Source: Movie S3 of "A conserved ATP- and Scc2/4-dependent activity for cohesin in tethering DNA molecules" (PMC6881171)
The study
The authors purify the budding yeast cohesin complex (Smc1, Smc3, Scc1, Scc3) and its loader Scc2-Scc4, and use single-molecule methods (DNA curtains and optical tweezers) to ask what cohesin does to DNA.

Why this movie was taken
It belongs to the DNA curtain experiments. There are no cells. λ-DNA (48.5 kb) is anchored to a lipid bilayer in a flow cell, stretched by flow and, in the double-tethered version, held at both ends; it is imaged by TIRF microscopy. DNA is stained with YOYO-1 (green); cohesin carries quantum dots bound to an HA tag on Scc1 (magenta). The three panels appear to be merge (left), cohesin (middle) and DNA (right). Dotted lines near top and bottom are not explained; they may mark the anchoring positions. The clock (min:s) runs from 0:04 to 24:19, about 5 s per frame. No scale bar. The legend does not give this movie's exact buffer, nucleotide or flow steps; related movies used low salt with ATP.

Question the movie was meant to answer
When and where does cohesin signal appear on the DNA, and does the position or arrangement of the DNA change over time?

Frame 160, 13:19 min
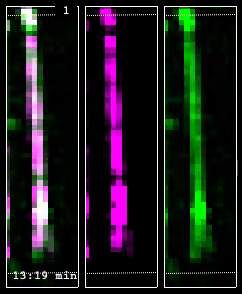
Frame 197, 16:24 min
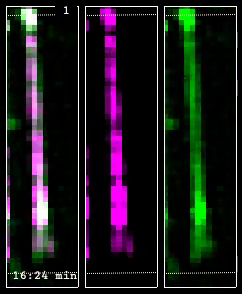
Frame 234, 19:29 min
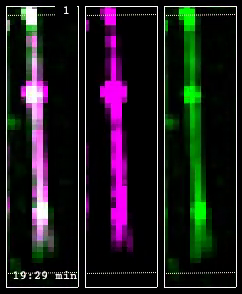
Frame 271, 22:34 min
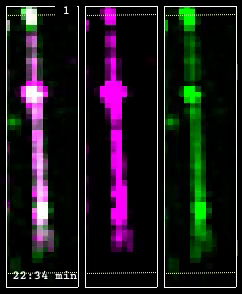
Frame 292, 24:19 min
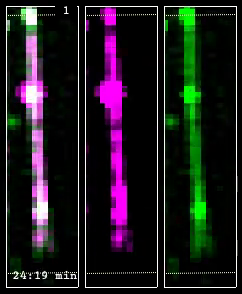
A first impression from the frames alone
A cohesin cluster lands first and DNA signal accumulates there afterwards. Seen: a bright cohesin cluster appears in one step at 19:09, while YOYO-1 there is barely raised. By 19:29 the same site is bright in YOYO-1, although the cohesin signal stopped spreading at 19:14. It then stays until 24:19. Inference: the cluster may collect DNA after landing. Slow YOYO-1 staining of DNA brought in with the cluster, or its slow settling into the TIRF field, could give the same order.

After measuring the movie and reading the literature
DNA brightening after cohesin lands: probably timing
A bright clump of cohesin really does land on the paired DNA late in this movie, but the DNA signal that seems to gather there seconds later is probably late because the movie smooths its DNA channel over two frames and takes the two colours at different moments.

What cannot be settled comes first: the raw exposures and their times are not available, and my controls for colour timing disagree. So the delay is probably, not certainly, technical.

A very bright cohesin cluster does land on the upper half of two already zipped DNAs at 19:09 and stays. This is one event. Its core is saturated, but the unsaturated halo shows that it arrives over two frames: 0.46 of its final level at frame 230, 1.08 at 231. The DNA stain follows, at 0.01, 0.27, 0.82 and 0.98 in frames 230-233 after removing the flicker of neighbouring DNA. The lag is about 1.3 frames, 6-7 s.

Part of it is processing. In 3 of 3 curtain movies the green channel behaves as a two-frame running mean, and the cohesin channel does not. That leaves 0.75-1.0 frame.

The rest may come from colours being exposed at different moments. The Methods give blue pulses at every 10th illumination. In movie S2 a body settles on bare surface, and a single frame shows its DNA and its cohesin in different places; at the final spot cohesin comes first and DNA a frame later, though they arrived together. This is the outcome that the first reader said would refute the idea, seen in 1 of 1 isolated settling bodies.

Against a fixed offset, 4 of 4 brief two-colour bodies (three in S1, one in S3) turn on in both colours in the same frame. The snapping of the pair at frames 78-81 needs only 0-0.5 frame beyond the filter, and cross-correlation favours one frame in S3, none in S2 and nothing in S1. A lag that varies between zero and one frame, depending on when in the frame the body arrives, would fit all of these; that is inference.

There is no sign that the pair gives up DNA: landmarks do not move, although an imposed shift was recovered, and the loss elsewhere is within normal wander. Pinning of the pair would weaken this. Bleed-through may add to the green, so the amount of DNA brought in is unknown.

The paper's text passages, Fig. 2, Fig. 5 and Fig. S2 do not report the event. The nearest opened paper finds DNA and cohesin rising simultaneously in yeast cohesin clusters (PMC7875533).

I conclude that a cohesin body, probably carrying DNA, lands, and that DNA collection afterwards is not supported. Extra capture within about 5 s is not excluded.

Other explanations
A. The cluster draws DNA from the pair (about 8%). For: a residual 0.75-1.0 frame lag after the filter. Against: landmarks move 0 px where intake equal to the site gain should move near ones by roughly 10 px (my estimate, assuming linear display and slack, unpinned DNA); the pair loses 339 units against a gain of 839, within its wander.
B. The landed cluster captures free DNA (about 8%). For: green bodies drift past at f218-228, at least one (f225-226) without visible cohesin. Against: no separate green body is seen reaching the site after f230.
C. Slow YOYO-1 uptake or settling into the TIRF field (about 10%). For: YOYO-1 is 0.16 nM; the halo itself grows over two frames with a sideways shift. Against: the S2 body is saturated green at its final spot by f207, and brief bodies are green at once.
D. Quantum-dot bleed-through into green (about 4% as the sole cause). Against: it should share the timing of magenta. It may still add to the final brightness, so the amount of DNA present is not established.
E. Video compression (under 2%). Against: other bodies switch on at full height in one frame (S3 f222, f225).

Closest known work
Nearest opened: PMC7875533 (passages). Yeast cohesin with loader forms clusters on double-tethered lambda DNA without needing ATP; DNA and cohesin rise simultaneously over about 30 s. Same: yeast cohesin, shared bright spot. Differs: clusters grow in place and gather tethered DNA; here a body arrives and no tethered DNA is seen to move. Left as new: nothing established.
PMC13539107 (opened, passages): several SMC complexes cluster DNA, both signals correlated; two DNAs zip together. No landing body in the passages read.
PMC4725763 (opened, passages): B. subtilis SMC clusters form before measurable compaction, the nearest real protein-first order; different protein, single-tethered DNA, shortening measured.
PMC5786502 (abstract opening only): fission yeast cohesin captures a second DNA only if single-stranded.
PMC3799460 (abstract opening only): YOYO-1 equilibrates very slowly on DNA, relevant to rival C.

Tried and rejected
A fixed one-frame offset between colours (claimed in my first draft): withdrawn, 4 of 4 brief bodies have none and the snap fits 0-0.5 frame. A 4-5 frame green rise: mostly flicker of the whole pair, gone after neighbour subtraction. Green held for two frames: no odd/even pattern; a running mean fits. Matching loss and landmark shift: neither found. Automated transient search on the DNA: dominated by flicker, not used as evidence.

